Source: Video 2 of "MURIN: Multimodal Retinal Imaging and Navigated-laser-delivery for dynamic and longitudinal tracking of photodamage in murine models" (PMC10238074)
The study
The authors build an instrument that combines optical coherence tomography (OCT), scanning laser ophthalmoscopy and a steerable 532 nm photocoagulation laser, and use it to make and follow laser lesions in the retina of living, anaesthetised adult mice (4 to 8 months old).

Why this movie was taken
It is part of the set filming the retina while the laser is being delivered. The mice are Müller glia-tdTomato reporters (Rlbp1:CreER; Rosa ai14) without a GFP marker. The setting is 5 successive pulses of 20 mW, 300 ms each, stronger than in the companion movie. The file shows one greyscale panel, an OCT depth cross-section; brightness reports light scattering by tissue, not fluorescence. It has 200 frames, described only as video-rate; the frame interval, pulse times and lesion positions are not printed, and there is no scale bar in the frames. Breathing can shift the image, mainly in depth.

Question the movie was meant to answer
What, if anything, happens to the retina in cross-section during repeated laser pulses, when, and where?

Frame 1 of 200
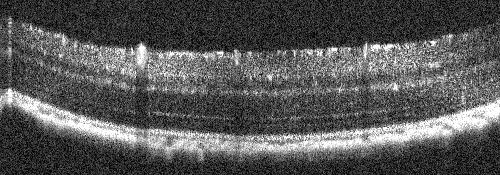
This is the retina of a living mouse in cross-section, with the vitreous above and the choroid below, and its layers show up by how strongly they scatter light. Ganglion cell axons and inner-retinal synapses scatter strongly, while the tightly packed photoreceptor nuclei scatter little and form the broad dark band below the outer plexiform layer. The faint line beneath that band is probably the external limiting membrane, where Müller glia join photoreceptor inner segments. The bright deep complex contains the photoreceptor outer segments, the retinal pigment epithelium (RPE) that renews and supports them, and the choroid. Müller glia span most of this depth, but their tdTomato is not read out here.

Melanin in the RPE and choroid absorbs 532 nm light strongly and turns it into heat. From other work, that heat spreads into the photoreceptors and can denature their proteins, raising scatter, so the pulses test whether injury starts in the outer retina and how far it spreads inward.

For now the retina looks attached and uninjured: its layers are in order, and the photoreceptor nuclear layer has no bright focus or swelling. The dark column in the close-up hangs below a bright structure at the inner surface, most likely a blood vessel, so the dimmed RPE there is shadow, not damage.

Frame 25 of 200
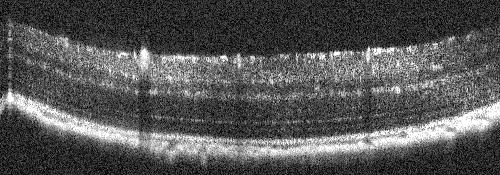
The retina shows no injury response yet. The photoreceptor nuclear layer stays evenly dark from one side to the other, and the external limiting membrane and the outer segment–RPE complex remain continuous apart from the vessel shadows. Either no pulse has been delivered, or any heating so far has been too weak, or outside this slice, to change scatter.

Around frames 8–11 the whole retina jerks: it ends a little deeper and slightly to one side, its layers keeping their spacing, and does not return by frame 25. That fits a single breath or a small eye movement rather than swelling or a steady breathing rhythm. During the jerk the limiting membrane fades and speckle blurs throughout, then both are sharp again by about frame 13, so the Müller–photoreceptor junctions were not briefly lost.

Small bright points come and go near the plexiform layers. These are probably capillaries of the inner-retinal circulation, where passing red cells change the scatter, though speckle could contribute. The vessel shadow persists unchanged, supporting the earlier reading that the RPE beneath it is only shaded.

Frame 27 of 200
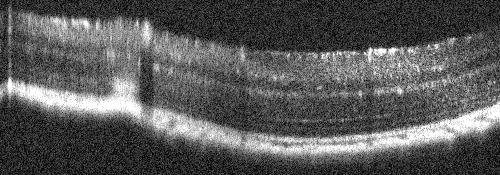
The outer retina now shows its first acute injury, almost certainly from a laser pulse, although pulse times are not marked. Beside the large shadowing vessel, a faint haze above the RPE at frame 26 becomes a compact, strongly scattering focus by frame 27, reaching from the outer segment–RPE complex into the once-dark photoreceptor nuclear layer. This fits heat from RPE and choroidal melanin denaturing photoreceptor proteins. The inner layers show no comparable focus.

The eye wall there is also pushed toward the vitreous: inner surface and RPE rise together by roughly a third of the retinal thickness, while the far side stays put. That rules out breathing and simple retinal detachment, and puts the source in or below the RPE. Rapid choroidal swelling, vapour or heat-contracted collagen are possible; the frames cannot separate them.

Motion blurs the layers on the lifted side, most at frame 26, so their fading does not prove tissue loss. The vessel's shadow looks darker only against the newly brightened tissue beside it, so it gives no sign of altered blood flow.

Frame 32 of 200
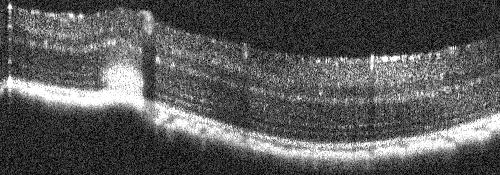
The photoreceptor layer is coagulating progressively: the scattering focus widens and climbs from frame to frame, from a low mound on the RPE to a dense dome filling most of the nuclear layer. This fits heat spreading inward from RPE melanin and denaturing proteins along the way, probably within one pulse or its aftermath.

The outer plexiform layer and inner surface bow toward the vitreous over the dome but stay traceable, so the inner retina appears displaced rather than coagulated. The retina there becomes only about 3% thicker, so the injured photoreceptors are probably swelling, but slightly. The dome's straight edge is where the vessel's shadow hides it, not necessarily where damage stops.

Layers on the lifted side are sharp again, confirming that their earlier fading was motion. The lift persists while the far retina sinks by about a tenth of the retinal thickness, its layers intact, so the eye has also tilted. Tilt alone cannot explain the burned side: the eye wall still bends by about a fifth of the retinal thickness once tilt is allowed for, and the RPE bends with it. This keeps the source in or below the RPE, perhaps heat-shrunken collagen or choroidal swelling.

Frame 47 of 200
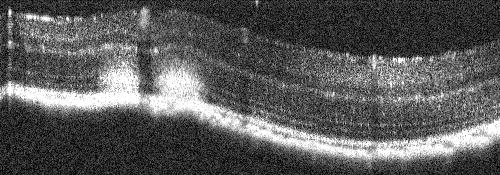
A second burn is coagulating photoreceptors across the large vessel from the first, almost certainly from another pulse at a new site. The nuclear layer there is dark through frame 39. By frame 42 a narrow mound stands on the RPE, and by frame 47 it has become a broad dome reaching toward the outer plexiform layer. This repeats the base-to-inner-retina spread expected of heat from pigment.

The first lesion stopped widening between the two burns and stayed strongly scattering, as expected if denatured protein remains after heat dissipates. The inner surface above it flattened by frame 35, so some of the bowing was transient.

The RPE and overlying retina now rise beneath the new lesion while the far left edge sinks slightly. Deformation that follows the burn favours local eye-wall contraction or choroidal swelling over whole-eye tilt alone. The inner layers bend and dim there without a coagulation focus; tilt or motion may explain the dimming. The vessel's shadow hides whether the lesions meet.

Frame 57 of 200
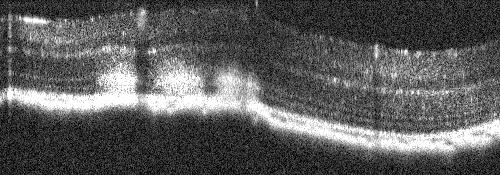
A third burn is now coagulating photoreceptors next to the second, farther from the large vessel. Photoreceptors there stay dark through frame 54. At frame 55 a faint haze rises from the RPE as nearby tissue blurs while the older lesions stay sharp, so the motion is local, and by frame 57 a scattering mound reaches well into the nuclear layer. The burn sits beneath a smaller surface vessel, whose shadow crosses it. The three onsets are about 14–15 frames apart, which strongly suggests regular pulses stepping across the retina.

The earlier burns neither spread nor fade clearly, and a narrow, less scattering gap separates the second from the third. Just beyond the new burn, the outer segment–RPE layers are still distinct, so coagulation stays confined.

The eye wall, steady until frame 54, now steps up beneath the new burn. Surface vessels on either side move about 3% farther apart, so the retina between them probably spreads through swelling or thermal expansion; this does not exclude contraction deeper in the eye wall. The inner layers dim without a focus, and the dimming reaches past the new burn into unburned retina, so tilt of the lifted tissue is a likelier cause than coagulation.

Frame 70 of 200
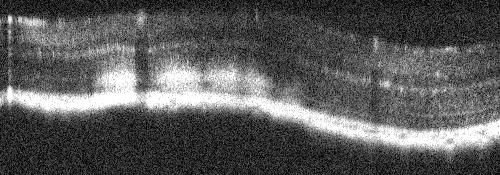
The third burn finishes coagulating its photoreceptors, and a fourth is probably starting just beyond it. Between frames 57 and 61 the third dome rises and widens, partly filling the less scattering gap I described beside the second burn, so these two injuries now nearly merge. By frame 63 its growth has largely stopped, and it then settles slightly lower while staying strongly scattering. This fits heat dissipating and some swelling relaxing, with denatured protein left behind.

At frame 68 the neighbouring nuclear layer is still dark and the outer segment–RPE layers are distinct. By frame 70 a faint haze rises from the RPE there, about one pulse interval after the third onset, and the eye wall beneath lifts, turning the sharp step into a smoother ramp. Deformation again follows the heated site. Motion blurs the whole retina in this frame, so the merged outer bands do not yet prove RPE damage. The far nuclear layer shows no coagulation.

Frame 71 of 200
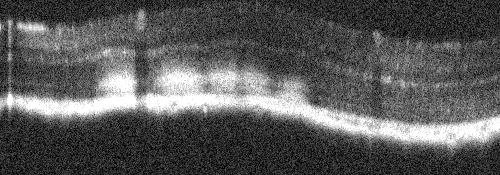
The fourth burn is now clear: what was a faint haze at frame 70 has become, one frame later, a compact, strongly scattering mound standing on the RPE and extending into the photoreceptor nuclear layer. It is still lower and dimmer than the older domes, so photoreceptor coagulation is probably at an early stage, again building from the pigmented side inward. A less scattering pocket remains low between the second and third burns, so their bases have coagulated less than their upper parts, and a gap still separates the third from the fourth. The darker stripe through the third burn is the shadow of the smaller vessel above it, so it need not mean spared tissue.

The eye wall rises beneath the new burn, and the retina above it arches toward the vitreous. Both sides of the retina have been blurred since about frame 68, as around frames 8–11, and the far side now rises with its layers together while the near edge sinks. A whole-eye jerk, perhaps a breath, therefore adds to any local swelling. On the far side, the limiting membrane fades without a scattering focus, which fits motion blur better than injury.

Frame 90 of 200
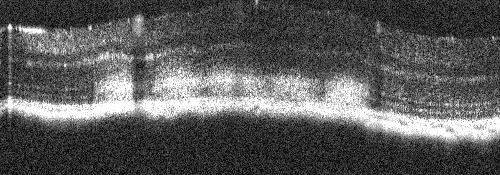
The fifth burn is coagulating the last targeted patch of photoreceptors, completing the row if each of the five planned pulses made one burn. First the fourth burn matures: its dome broadens and climbs through about frame 77, closing most of the gap to the third, then settles very slightly lower by frame 84 as scatter at its base begins to fade. The pocket low between the second and third burns does not fill in and becomes a little less scattering, so some tissue near the photoreceptor bases there stays less coagulated.

The fifth site's nuclear layer is still dark at frame 84, when its outer segment–RPE bands look blurred together, perhaps from early heating or local motion. A small mound stands there at frame 85 and a broad dome by frame 90, about 15 frames after the previous onset. The eye wall again steps up beneath it.

The inner retina rises without a focus. It is now much less scattering over the row, but over the fifth site most of that dimming came before this burn, so altered tilt or signal strength explains it better than heat; nerve fibres are known to scatter direction-dependently (PMC5745103). Beyond the small vessel bordering this burn, the limiting membrane and outer bands are distinct, confirming that their earlier fading was motion. Injury remains confined there.

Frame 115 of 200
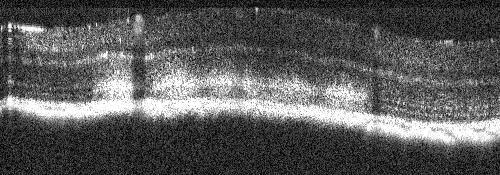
The pulse train has probably ended, and the burned photoreceptors are settling into a lasting injury. No sixth focus appears, although more than one pulse interval passes after the fifth onset, which supports one burn per planned pulse. The fifth dome keeps its height and the strong scatter of its middle, as expected if denatured protein remains after heat dissipates.

Its base changes: from about frame 93, scatter falls there by nearly a fifth in displayed brightness, leaving a greyer band between the coagulated nuclear layer and the RPE. The fourth burn's base also fades, and similar patches lie under the third. Early fluid leakage or disrupted inner and outer segments could cause this; the frames cannot separate them.

The eye-wall step smooths somewhat into a ramp, but the broad arch persists. Thermal expansion should relax on cooling, so swelling or lasting tissue contraction now fits better. The retina over the later burns is only a few per cent thicker than before injury and the RPE–choroid band is not visibly thicker, so most of the lift comes from deeper. The outer plexiform layer can be traced over the burns, supporting displacement rather than coagulation of the inner retina. Beyond the small vessel, photoreceptors show no spreading focus.

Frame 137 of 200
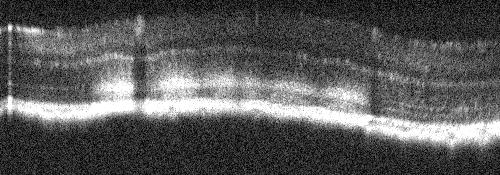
The burned photoreceptors are now holding a stable injury. All five foci stay strongly scattering and in place, with no sixth focus for more than three pulse intervals after the fifth onset, so the pulse train has almost certainly finished. Heat should have largely dissipated by now, so the persistent scatter fits irreversibly denatured protein.

The greyer band between the coagulated nuclear layer and the RPE persists, and by frame 137 it can be followed beneath most of the row on the far side of the large vessel. Early fluid or disrupted inner and outer segments remain possible. Its clearer outline could come partly from the smoother speckle, which appears throughout the retina and so probably reflects motion or averaging, not a tissue change.

The eye-wall arch also persists with little relaxation, further favouring swelling or lasting contraction over heat expansion. The outer plexiform layer stays traceable over the burns, and photoreceptors beyond both ends of the row show no spreading coagulation.

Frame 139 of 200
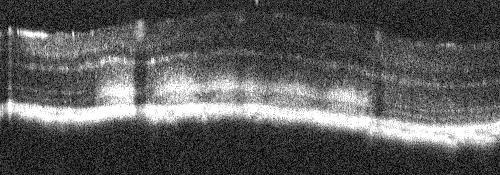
The burned photoreceptors remain stably injured, with no new focus and no spread beyond the row. The first burn, on the near side of the large vessel, now also shows a greyer band between its strongly scattering dome and the RPE, hinted at in frame 138 and clearer by frame 139. All the burns may therefore share this layered pattern, with the densest coagulation held above the photoreceptor bases. Its appearance over two frames is too little to call fresh fluid or tissue loss, since a slight slice shift could reveal it.

The whole retina is moving as the band appears: speckle is still smooth on both sides, the near side sinks with its layers together, and the small vessel shifts slightly away from the large one. This resembles the jerks around frames 8–11 and 68–72, so a breath, eye movement or slice drift explains it better than renewed swelling. Bright points in the outer plexiform layer beside the large vessel are probably capillaries, with speckle also possible. Near the row's outer edge the limiting membrane is softened but still traceable, so photoreceptors there still look uninjured.

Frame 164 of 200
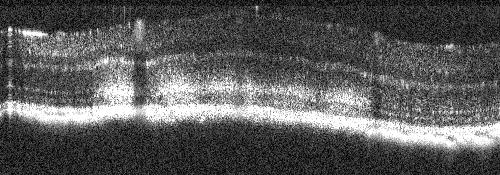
The burned retina holds its injury without visible progression: all five coagulated patches stay strongly scattering and in place, no new focus forms, and the eye-wall arch persists. With no further heating apparent, this supports lasting protein denaturation, with swelling or tissue contraction maintaining the deformation.

The greyer band above the RPE remains under the middle burns but does not widen, so these frames give no sign of fluid building up there. Under the first burn it is less distinct by frame 164, so my suggestion that all five burns share this layering is uncertain. The domes look grainier and softer-edged, but speckle sharpens throughout the retina by about frame 142, so this is not good evidence of spread.

Beyond the small vessel, the limiting membrane is a clear beaded line again from about frame 140, as it was before the jerk blurred it. That is returning visibility rather than repair, and suggests Müller–photoreceptor junctions survive close to the row. A small dark gap in the deep complex there, probably a choroidal vessel, stays unchanged.

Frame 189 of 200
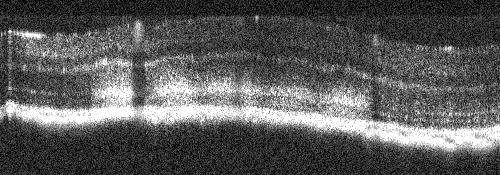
The burned photoreceptors hold their injury: all five coagulated patches stay in place, no new focus forms and the eye-wall arch persists. With the pulses apparently long finished, this again fits irreversible protein denaturation, with swelling or tissue contraction keeping the eye wall deformed.

The burns keep their strongest scatter midway through the nuclear layer and grade into weaker scatter above. Neither their height nor the scatter of their upper parts falls over these frames, including in the first burn, so nothing suggests that swelling or protein aggregates are relaxing. The near and far sides drift slightly deeper, but the edge of the imaging range shifts too, so this is not good evidence that the tissue is sinking. The greyer band above the RPE remains thin, so these frames give no evidence of accumulating fluid.

Beyond the small vessel, the limiting membrane and the band beneath it stay in register, varying only with speckle, and the choroidal gaps are unchanged. Photoreceptors there still show no spreading coagulation, although normal scatter cannot exclude subtler or later injury.

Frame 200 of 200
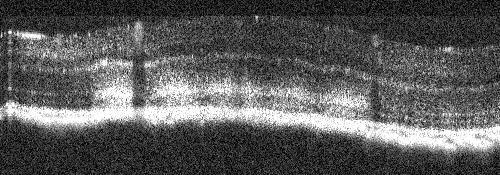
The burned retina ends the movie in the same stable, injured state: all five coagulated patches keep their place and strong scatter, no new focus forms, and the eye-wall arch does not visibly relax. The height of the burns and the scatter of their upper parts stay essentially unchanged, so slow relaxation of swelling or protein aggregates gains no support. The greyer band above the RPE stays thin, and the small vessel's shadow varies only within speckle.

Over the whole movie, each burn built from the pigmented side into the photoreceptor nuclei within a few frames, then largely stopped. That is what brief heating by melanin should do, leaving denatured protein behind. Only the burn bases changed more slowly, fading into the greyer band.

The outer plexiform layer still runs over the row except at the vessel shadows, so the inner retina appears displaced rather than coagulated, although it scatters much less than before the burns. Whether its cells, including Müller glia, or the RPE are functionally harmed cannot be read from scatter; photoreceptor death and glial responses would probably need later imaging.

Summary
Photoreceptors depend on the RPE beneath them, but melanin in the RPE and choroid absorbs 532 nm light and, from other work, turns it into damaging heat. Through frame 25 the retina looked uninjured. Photoreceptors then coagulated at five neighbouring sites, with onsets near frames 26, 41, 55, 70 and 85. Each burn began at the RPE, climbed into the nuclear layer as a strongly scattering dome and largely stopped within about 5–10 frames, as expected if brief heat denatures protein and then dissipates. The eye wall rose toward the vitreous from the first burn, and its arch extended with the row. The third and fourth domes settled slightly. Growing burns bridged much of the gaps to their neighbours, but a less scattering pocket low between the second and third persisted to the end. The bases of the later burns faded after each formed, leaving a greyer band above the RPE, evident from about frame 98. All five injuries persisted to frame 200. The outer plexiform layer bent over them but stayed traceable, so the inner retina appears displaced rather than coagulated.

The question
The movie answers clearly when and where visible injury occurs, and partly what it is. Photoreceptor coagulation appears five times, about 14–15 frames apart, matching five pulses stepping across the retina, although pulse times are inferred. Frames 26–32, 41–47, 55–61, 70–77 and 85–90 show the burns forming, and frames 98–200 show them persisting without a sixth. Strong new scatter is confined to the outer retina along the row. Photoreceptors farther out show no coagulation. Eye-wall deformation accompanies the burns. Whole-retina jerks around frames 8–11, 68–72 and 135–139 blur all layers and are not injuries. Scatter cannot establish cell death, RPE function or Müller glial response, and one slice cannot show the lesions' full extent.

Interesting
First, the eye wall arches as burns form and barely relaxes by frame 200. After allowing for tilt, it rises at the third site by nearly half the retinal thickness, yet the retina over most burns thickens only by a few per cent and the RPE–choroid band is not visibly thicker, so the source is probably deeper. Contracted collagen or deep choroidal swelling could sustain this; purely thermal expansion fits poorly. The companion movie, with weaker pulses, shows small foci without such an arch. I am confident of the deformation but unsure of its cause. Volumetric OCT reaching the sclera, histology and albino controls could separate these.

Second, a greyer band separates the dense coagulation from the RPE, clearest under the middle and later burns by frames 115–139. It could be early fluid or disrupted inner and outer segments. Confidence is moderate for the band, low for its meaning, since its visibility varies with slice and speckle. Fluorescein angiography, electron microscopy and OCT over hours could test it.

Third, the inner retina over most of the row falls to roughly half its starting displayed brightness and does not recover. Over the fifth site most of the dimming came before that site's own burn, so changed angle or signal strength is likelier than coagulation; nerve fibres are known to scatter direction-dependently (PMC5745103). Altered inner-retinal tissue is not excluded. Confidence is high for the dimming, low for its cause. Imaging the arch from several angles, with OCT angiography, would test this.

